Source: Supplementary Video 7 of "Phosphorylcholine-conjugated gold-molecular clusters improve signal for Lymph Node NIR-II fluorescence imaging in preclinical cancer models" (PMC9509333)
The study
The authors make near-infrared fluorescent gold molecular clusters and test them in living, anaesthetised female BALB/c mice as tracers for imaging the lymph nodes that drain a tumour. They compare glutathione-coated clusters (Au-GSH), the same clusters carrying phosphorylcholine (Au-PC), and the dye ICG.

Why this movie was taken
It is one of the Au-GSH recordings. The mouse bears 4T1 breast tumours on both hindlimbs. A 4x dose (about 1.2 mg) of Au-GSH is given into the tumour in situ, and the left-side tumour and its drainage are imaged in real time. The single greyscale wide-field view shows emission above 1100 nm (NIR-II) under 808 nm laser excitation (70 mW/cm2); brighter means more detected light, mainly from the probe. Exposure 40 ms, stated rate 20 frames per second, total about 66 s. No clock, labels or scale bar are printed. The file has 1111 frames.

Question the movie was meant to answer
After Au-GSH is injected into the left tumour, where does signal appear in the body, when, and how bright is it relative to its surroundings?

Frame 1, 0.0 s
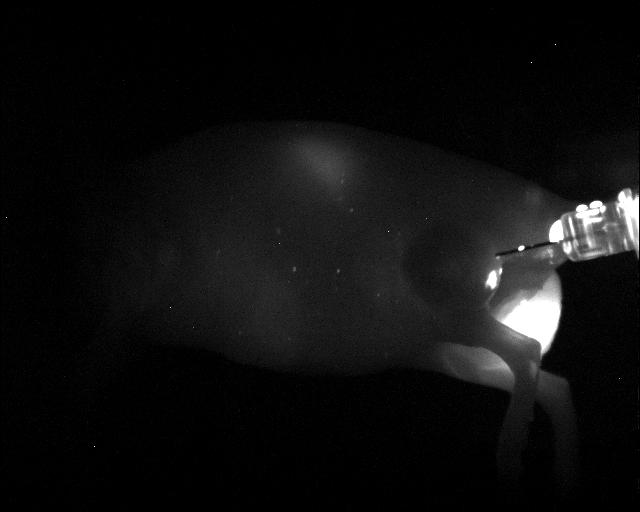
The system is the lymphatic drainage of a 4T1 tumour on the left hindlimb of an anaesthetised mouse. Fluid that leaks from tumour vessels normally enters blind-ended initial lymphatics, whose overlapping endothelial cells act as flap valves. Valved collecting vessels then carry it to regional nodes, where sinuses and macrophages filter it; from the hindlimb these are known to include popliteal, inguinal and iliac nodes. Injecting Au-GSH into the tumour adds tracer and raises interstitial pressure, so the experiment asks which vessels and nodes take it up and how fast. Clusters this small can also enter blood capillaries and be filtered by the kidney.

The left side has not yet visibly drained any probe: the needle is at the left hindlimb, the rounded tissue beside it is still dark, and no vessel or node stands out on the flank. A small bright spot below the needle tip could be a trace of probe or reflected light. The animal is probably not probe-free, however. The saturated mass behind the near leg is probably the right tumour, already injected, and the far limb glows more than the near one. The faint dorsal flank patch may be a kidney clearing earlier probe, so later signal must be judged against this baseline.

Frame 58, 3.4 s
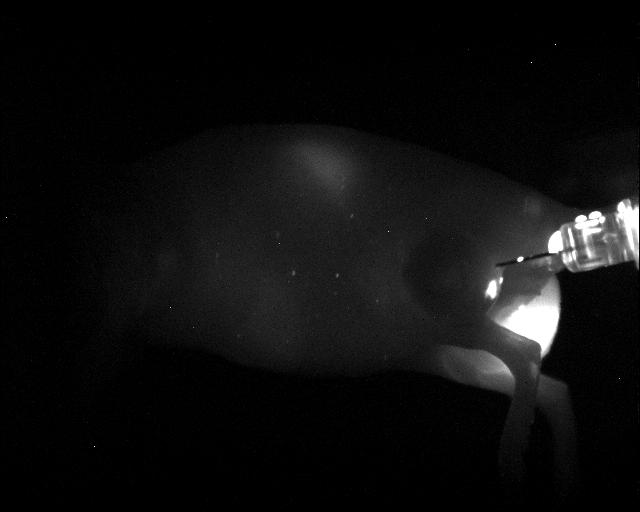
The left tumour still holds no visible probe, so its lymphatics have nothing to carry yet. The rounded tissue beside the needle stays darker than the flank around it, and no vessel or node lights up ahead of it. An injected bolus should brighten this tissue at once, since it would sit just under the skin, so delivery has probably not begun. The bright spot below the needle tip shifts with the skin but does not spread, which argues against a growing depot there.

Around 1.7 s the hindquarters shift as the needle is handled, and the far inner thigh briefly looks brighter. It returns to its earlier level by 2.3 s, so this is a change in how the limbs overlap and light reaches the camera, not probe moving through tissue. The dorsal flank patch is steady, at about twice the brightness of the nearby flank. That fits a kidney holding earlier probe, but does not prove it: in the companion right-tumour recording a dorsal patch emerges roughly 15 s after injection, so such signal need not be slow, and steadiness over 3 s says only that little is arriving now.

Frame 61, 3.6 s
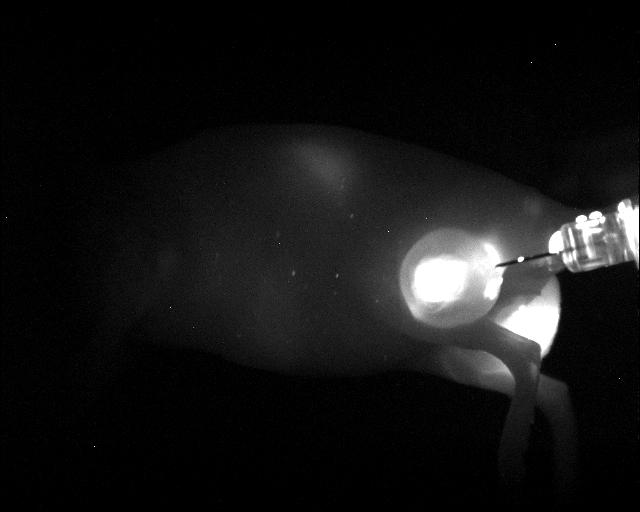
The left tumour is now receiving Au-GSH. A faint patch appears inside it at about 3.4 s, well ahead of the visible end of the needle, so the outlet is probably buried there, and within roughly 0.1 s this becomes a saturated core. Such a fast rise fits plunger-driven bulk flow, since diffusion would need minutes to hours to cross millimetres of tissue. The injected fluid is probably splitting open the dense tumour matrix and raising interstitial pressure, which could drive tracer into lymphatics at the margin.

The whole rounded mass now glows to a clear edge, confirming that the dark tissue beside the needle was the tumour. Much of this halo is probably core emission scattered by tissue, so it does not prove that probe has reached the edge. Brightening at the needle entry could be scattered light or backflow along the track. No draining vessel or node appears, and the dorsal flank patch has not brightened, so drainage is not yet visible.

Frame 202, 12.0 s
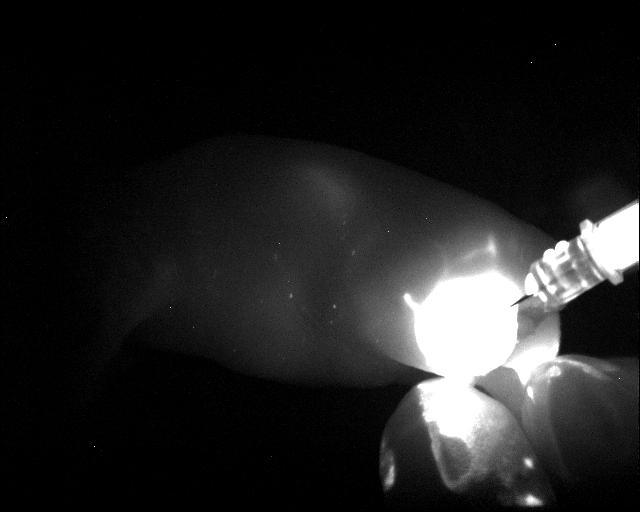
Au-GSH bursts out of the left tumour almost as soon as it is injected, probably along small vessels at its margin. At 3.7 s, within about 0.2 s of the core saturating, a bright streak stands dorsal to the tumour, reaching out by roughly a third of the tumour's width, and a shorter one runs ventrally from the head-side margin. A fine side branch points headward from the dorsal streak by 3.8 s. Lymphatic pumping could not fill channels this fast, so injection pressure must have driven the probe into paths already there. Scatter would give a smooth halo, so these lines suggest peritumoural lymphatics; veins or splits along a tissue plane remain possible. The core covers most of the mass by 5.0 s and the whole tumour is saturated by about 6.4 s, although scattered light exaggerates how evenly probe fills it.

Fingers come to rest against the limb at about 7.9 s and the needle is re-angled. A head-side spur then appears at 8.7 s and roughly doubles its reach between 9.2 and 11.3 s, while a third, fainter channel leaves the dorsal head-side margin by 9.5 s and climbs toward the back. Compression may be pushing probe into further vessels, or tissue movement exposing them. The glowing glove is reflected emission or leaked probe. No distinct node appears, and the dorsal flank patch has not brightened, so only the first stretch of drainage is visible.

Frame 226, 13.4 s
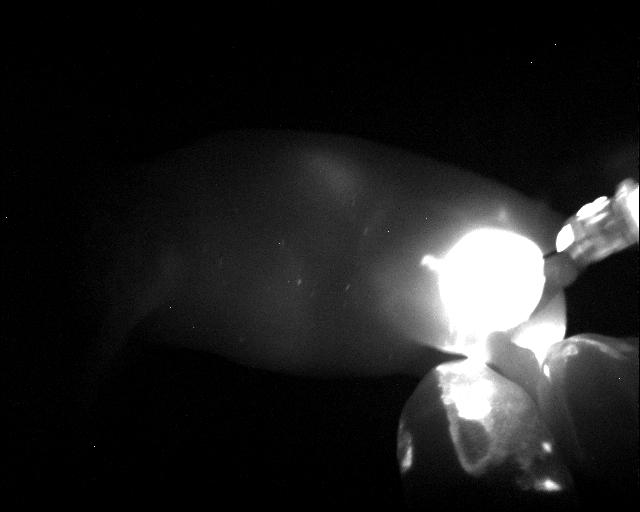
The left tumour's margin is still sending a little Au-GSH along one path, while its other channels hold steady. From 12.0 to 13.1 s the third, faint channel shows its headward bend more plainly, so it is probably still filling, although a small shift of the tumour's glare could also uncover it. The dorsal streak, its side branch and the head-side spur keep the same pattern, and the spur's earlier lengthening has stopped. The first filling was probably driven by the injection, and flow may have slowed as that push eased. Continuing flow would be invisible in channels already full, or in deeper vessels that scatter blurs.

At 13.4 s the tumour is dragged toward the back and tail as the needle is pulled, and the nearby skin follows, as expected for a mobile subcutaneous mass. The spur travels with it, which supports a channel in attached tissue over a reflection. The dorsal streak shrinks to a small spot within about 0.3 s, probably because the raised tumour and folded skin hide it; stretch could also squeeze it empty, so its return would help decide. No node appears, and the dorsal flank patch is not clearly brighter.

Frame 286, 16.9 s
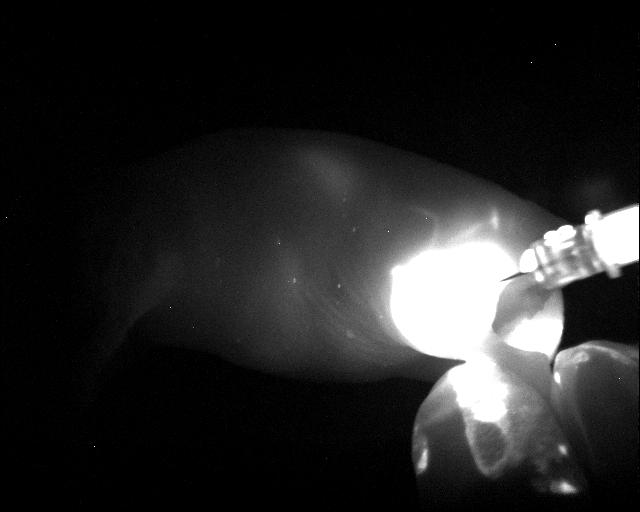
The channels dorsal to the left tumour still hold Au-GSH, so the pull hid or squeezed them without lasting drainage. As the tumour swings back toward the head between 14.0 and 14.6 s, the dorsal streak and its side branch reappear. The third channel is now a clear bent line, rising from the dorsal head-side margin and turning headward, and all keep much the same paths through 16.9 s. Such a quick return favours probe held in fixed paths, probably peritumoural lymphatics, over loose fluid that stretching should smear. Rapid refilling from the tumour, or a loaded vein, remains possible.

While the tumour is still raised, from 13.6 to 14.3 s, two thin parallel lines show at its ventral margin. They lie about where the first ventral streak ran, so they are probably that outlet, hidden again when the tumour drops back.

The needle has not left: less shaft shows by 15.2 s, so it has probably been advanced again, pushing the tumour headward. The skin ahead buckles into fine parallel lines, which are probably folds catching tumour light, because they appear with the push. The head-side spur shrinks to a bump, likely overlapped by the displaced tumour. Saturation hides any further delivery. No node appears, and the dorsal flank patch is steady, so visible drainage remains beside the tumour.

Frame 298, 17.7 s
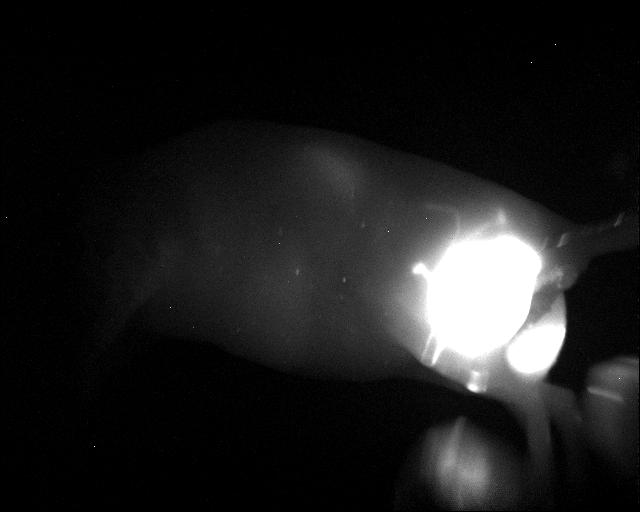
The left tumour keeps its Au-GSH depot as the needle comes out. From 16.9 s the pushed tumour springs back toward the tail while the shaft slides back; the tip is still at the tumour's edge at 17.5 s and gone by 17.6 s. The mass stays saturated, so any backflow along the track is small or hidden by glare. From here, drainage must run on pressure stored in the swollen matrix and on the lymphatics' own pumping.

The head-side spur returns by 17.1 s as a hooked channel with a bright tip, so the tumour had overlapped it, and the flank skin lines vanish, confirming folds. The two parallel ventral lines reappear at the same time and persist after the fingers let go, so they are probably probe-filled vessels running toward the belly or inner thigh, uncovered rather than newly filled; wet creases remain possible. The short blunt spot left where the fingers were could be leaked probe.

The dorsal streak stands out less than it did in the first seconds, through emptying, dilution or stronger tumour glare. The third channel keeps its sharp headward bend. No node is clear, and the dorsal flank patch is steady.

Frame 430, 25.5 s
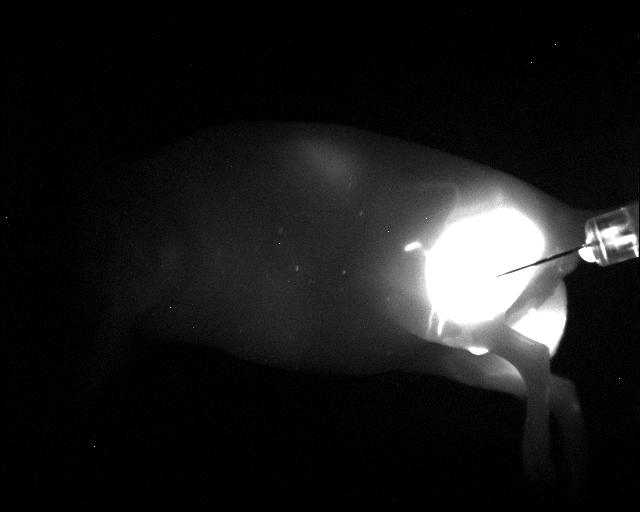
The left tumour is probably being loaded a second time, because a needle returns to its tail-side edge at 19.0 s and by 20.3 s its visible end lies over the middle of the saturated mass. It stays there while the tumour and head-side spur shift slightly with it by 25.5 s, so the tip is probably embedded. This corrects my expectation that drainage would run unassisted after withdrawal. Saturation hides whether more Au-GSH is delivered.

The channels at the margin keep their paths. The head-side spur changes from a hook to a longer bright bar, most likely because the tissue is stretched and turned, though added pressure could also have filled it. The dorsal branch stays faint, and the paired ventral lines persist with the fingers gone, which favours filled vessels over finger-made creases. The glow on the far inner thigh was exposed when the limbs dropped back, so it is not new drainage.

No node appears, and the dorsal flank patch is steady.

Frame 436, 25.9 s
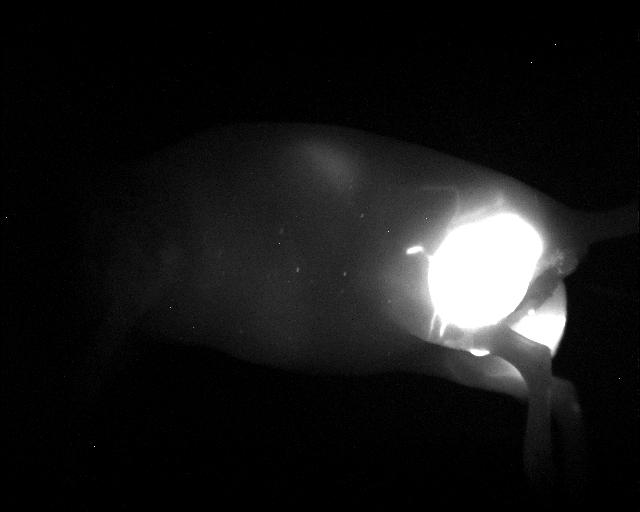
The left tumour retains its Au-GSH depot as the needle is withdrawn a second time, and its visible outlets stay loaded. The needle moves back slightly at 25.6 s, is almost out by 25.8 s and is gone by 25.9 s. The saturated mass settles a little ventrally and its head-side edge moves slightly tailward, as expected when soft, mobile tissue is released from an embedded needle. This small change in outline does not measure probe loss.

The fold beside the needle's path shows brighter flecks once the shaft clears it. A little probe may have leaked back along the track, but uncovered or wet tissue catching tumour light would look similar.

The head-side spur stays a bright bar with the needle out, so holding the needle in place was not what gave it that shape; it has probably kept its probe. The dorsal channels and paired ventral lines also persist. No node appears, and the dorsal flank patch is steady.

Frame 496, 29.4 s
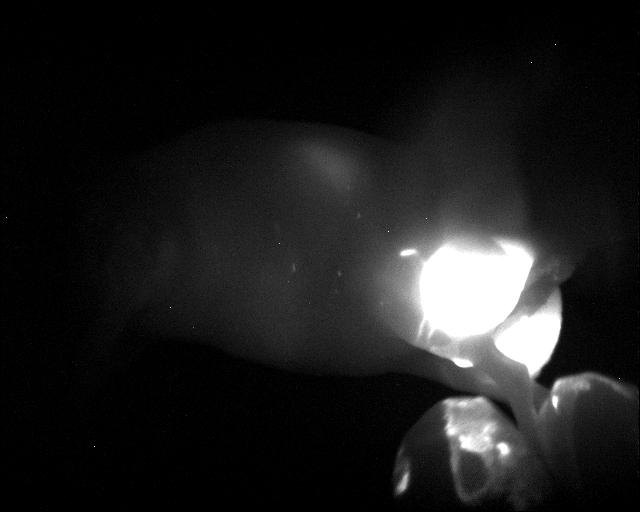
Drainage from the left tumour is at a visible standstill once the animal is left alone. From 25.9 to 28.8 s, with no needle or fingers on it, the head-side spur, dorsal channels and paired ventral lines keep their length and brightness, and no node appears. Channels already full could still carry flow, but no new front advances. Mouse collecting lymphatics are known to contract only several times a minute, and often less under anaesthesia, so three seconds could miss a pumping stroke.

By 29.4 s gloved fingers hold the leg and the limbs shift, exposing more of the saturated right tumour. A blurred object, probably the other hand, covers the dorsal edge of the left tumour, so the loss of the dorsal streak and branch is not emptying. The spur and ventral lines move with the tissue, as attached channels would. Handling could massage probe onward, but no such advance shows yet. The dorsal flank patch is steady.

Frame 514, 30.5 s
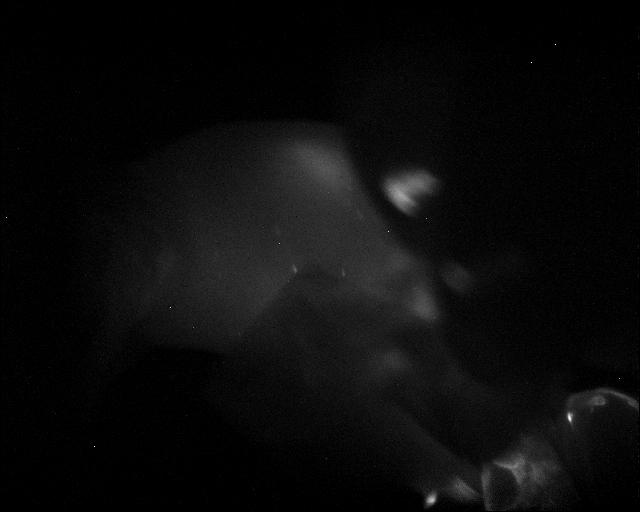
The left tumour's drainage cannot be followed here: a gloved hand or the material it holds sweeps over the hindquarters from 29.6 s, blocking both excitation and emission. The sudden darkness is therefore not tracer clearance. The uncovered right tumour is still saturated at 30.1 s. The strokes could be wiping away leaked probe or massaging the tumour, which might push fluid into lymphatics, but the purpose is unclear.

The covering gives a useful test of scattered light. The dorsal flank patch keeps much the same brightness with both tumours largely hidden, so it is not just their scattered glow; a kidney holding earlier probe still fits. A short, dimmer bar reappears at the head-side spur's position at 30.3 s while both tumours are covered, favouring probe in a channel over reflected tumour light. The blunt ventral spot passes no such test: it is bright at 30.1 s, when the right tumour is also exposed, and dark when that tumour is covered. No node shows on the exposed flank, even without the tumour's glare.

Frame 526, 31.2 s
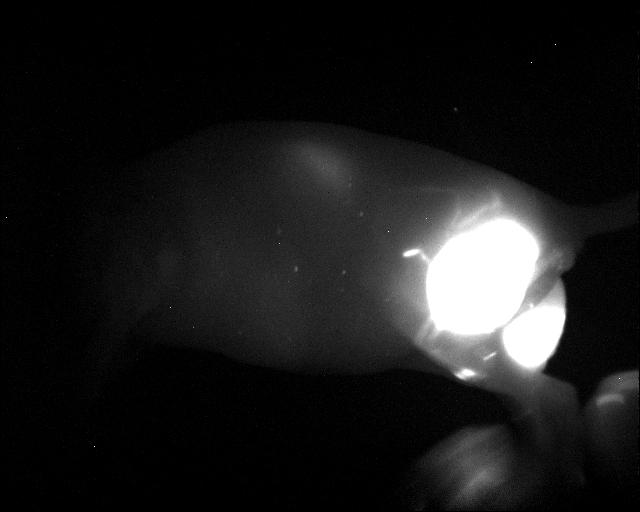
The left tumour keeps its Au-GSH depot and marginal outlets through the handling, so the darkness was only cover. A hand or the material it holds still blocks the hindquarters at 30.9 s, and by 31.2 s the tumour is exposed again and fully saturated, with the right tumour saturated behind it.

The head-side spur is now a bright tip joined to the tumour by a thinner, dimmer neck. If the strokes were wiping, its survival argues against a surface droplet and fits a channel under the skin, perhaps a lymphatic segment wider or shallower at its tip. The dorsal channels and ventral lines also return. The bright spot at the belly edge lights up at 30.7 s just as part of the right tumour is uncovered, and is dark when that tumour is covered, so it may be far-limb tissue lit by the right tumour, though the shared cover could also explain the match.

The third channel also comes back on its earlier path, rising from the dorsal head-side margin and then running headward as a thin, faint line. It has kept this course since before the strokes, which favours a vessel, probably a small collecting lymphatic, over a passing skin fold. No node appears, and the dorsal flank patch is little changed, so any massage has produced no clear distant drainage.

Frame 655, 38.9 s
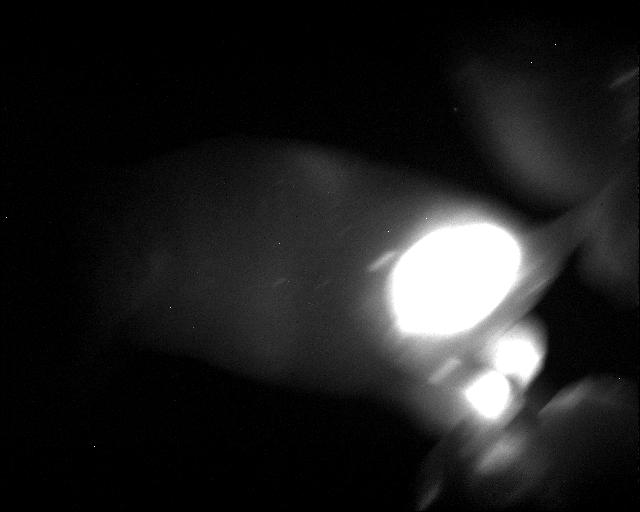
Drainage from the left tumour stays confined to its first short channels, even though handling keeps bending and stretching the tissue. The head-side spur holds one shape from 31.2 to 37.6 s, a thin bent neck leading to a bright tip, and the paired ventral lines rejoin the tumour edge after each movement. The third channel also persists, with its headward arm faint but visible until 38.5 s, and its end does not clearly advance. Paths this stable favour probe held in vessels, probably peritumoural lymphatics; in BALB/c mice, lymphatics from the lower back are known to run headward to the axillary node [PMC5935665], so the third channel could belong to that route.

The belly-edge spot shrinks to a sliver as the thighs shift, which further suggests far-limb tissue lit by the right tumour and glimpsed between the legs.

By 38.9 s hands stretch the hindquarters and blur widens every source, so the lost channels and dimmer dorsal flank patch do not show clearance. The second saturated spot beside the right tumour was probably exposed by limb rotation. No node appears.

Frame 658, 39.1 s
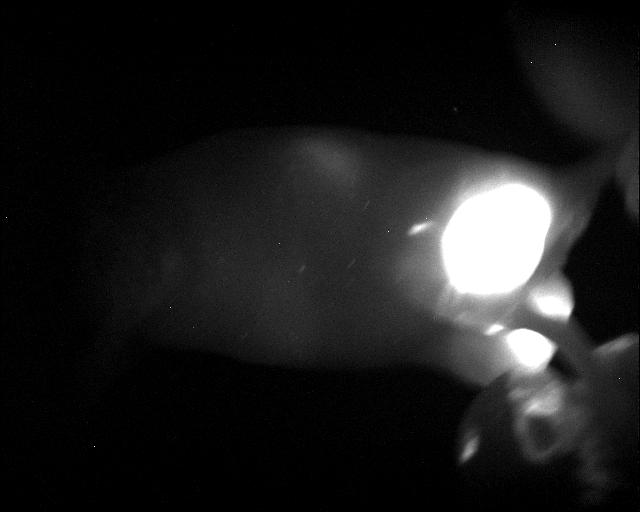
The hands pull the left hindquarters tailward and dorsally, and the tumour's Au-GSH depot moves with them, still saturated. Displacement falls off toward the head: the tumour travels farthest, while three faint marks on the flank move less. The skin is therefore stretching, and the marks are probably fixed in or on it, not probe travelling along a vessel.

As blur lessens, the head-side streak sharpens into a compact bright segment separated from the tumour by a dimmer gap. It is probably the spur's tip, with its thin, dim neck still lost in the remaining blur or drawn finer by tension, so the gap alone does not show a broken or emptied channel. A small spot on the ventral side moves almost exactly with the tumour, placing it in or on attached near-limb tissue; it could be a filled segment or leaked probe. The fine lines coming back into view ventral to the tumour match the place and direction of the paired ventral lines, so they are probably those outlets rather than new skin folds.

The dorsal flank patch is distinct again, so its dimming was blur. No node appears.

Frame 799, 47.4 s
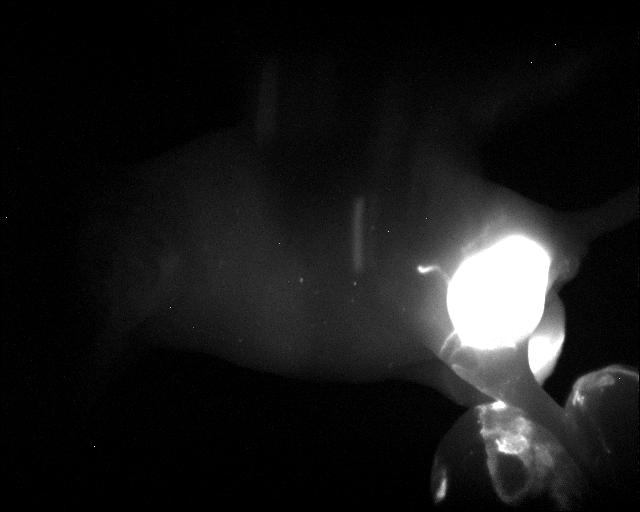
The left tumour's outlets survive the stretching still loaded with Au-GSH, but drainage shows no advance beyond them. The head-side spur's thin neck is visible again by 39.2 s, while the tissue is still under tension, so the earlier gap was probably blur; the neck stays continuous as tension eases, bends by 41.9 s and then holds its shape. This supports one continuous channel, probably a peritumoural lymphatic. The paired ventral lines and dorsal channels also return, the latter partly merging with tumour glow, and the third channel's faint headward arm is still traceable at 41 to 43 s.

The dorsal flank patch shifts ventrally at 41.9 s, well over twice as far as the nearby skin marks, and is back by 43.3 s. This places it beneath the skin, as expected of a mobile kidney displaced or viewed differently as the trunk rolls, and argues against a skin stain. By 47.4 s a moving hand or object covers it, so its loss is not clearance. The faint vertical bars are probably reflections from that object, not new vessels.

No node appears. The right tumour's reappearance reflects limb position.

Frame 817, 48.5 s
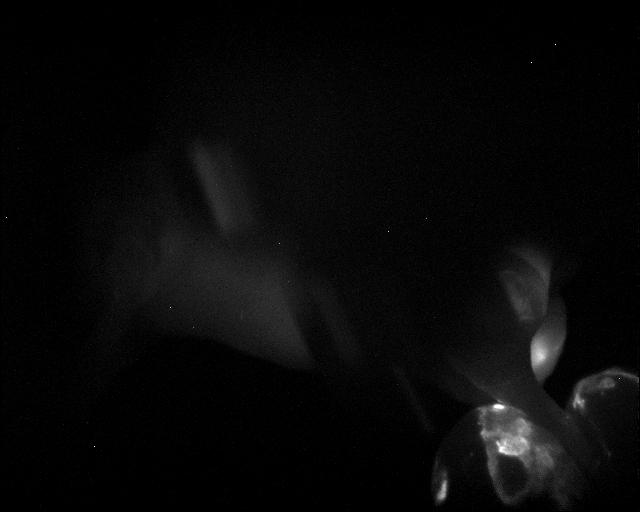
The left tumour's Au-GSH depot turns out to be uneven once its glare is cut. A moving hand or object repeatedly blocks part of the light, and at 48.0 and 48.3 s the mass drops out of saturation to show an irregular core with a ragged ventral edge, set apart from a crescent at the tail-side rim by a dimmer band. Much the same layout is glimpsed at 47.6 s, so part of it is probably real: fluid injected into dense tumour tends to pool along tracks and splits rather than permeate evenly. The shadow's edge could still shape the band and the dark head-side part. My earlier note that probe had spread through most of the mass therefore probably overstated it.

The full tumour and head-side spur return at 47.8 s, so the darkness is not clearance. The ventral lines stay visible at 48.0 s beside the dimmed tumour, modestly favouring probe-filled vessels over creases lit by its glare. The right tumour also dims while keeping its outline, as expected if excitation is shaded. No node appears.

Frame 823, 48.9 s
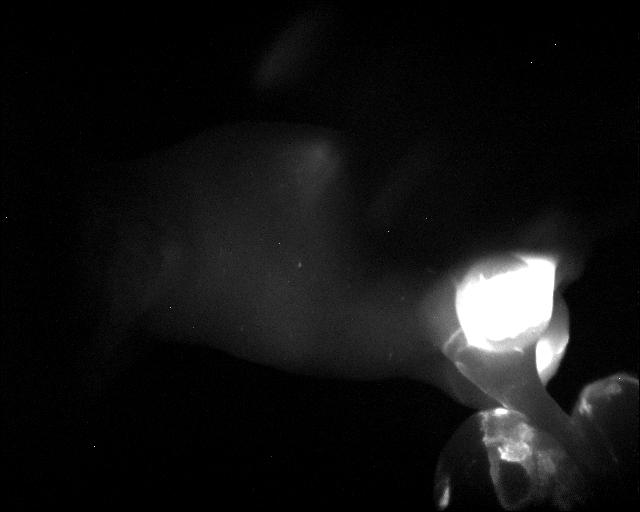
The left tumour keeps its Au-GSH depot through another pass of the hand or object. The hindquarters go dark at 48.6 s and the tumour is saturated again at 48.9 s, too fast for clearance and refilling. The saturated core has a ragged dorsal edge and a dimmer rim on its dorsal and ventral sides, which supports uneven pooling, although stretch or leftover shading could contribute.

The glove holding the limb carries sharp, patchy signal that stays strong at 48.8 s, at more than half its 48.9 s level, while the left tumour is fully covered. Much of it is therefore probably leaked probe rather than reflected tumour emission. That weakens the vessel reading nearby, because probe smeared on skin or caught in creases could also form lines.

The paired ventral lines are visible as a thin hook with a fine line along the front edge of the stretched limb. The head-side spur's position still lies under the shadow at the tumour's dorsal head-side edge, so its absence here says nothing about wiping or emptying. The dorsal flank patch returns, and no node appears.

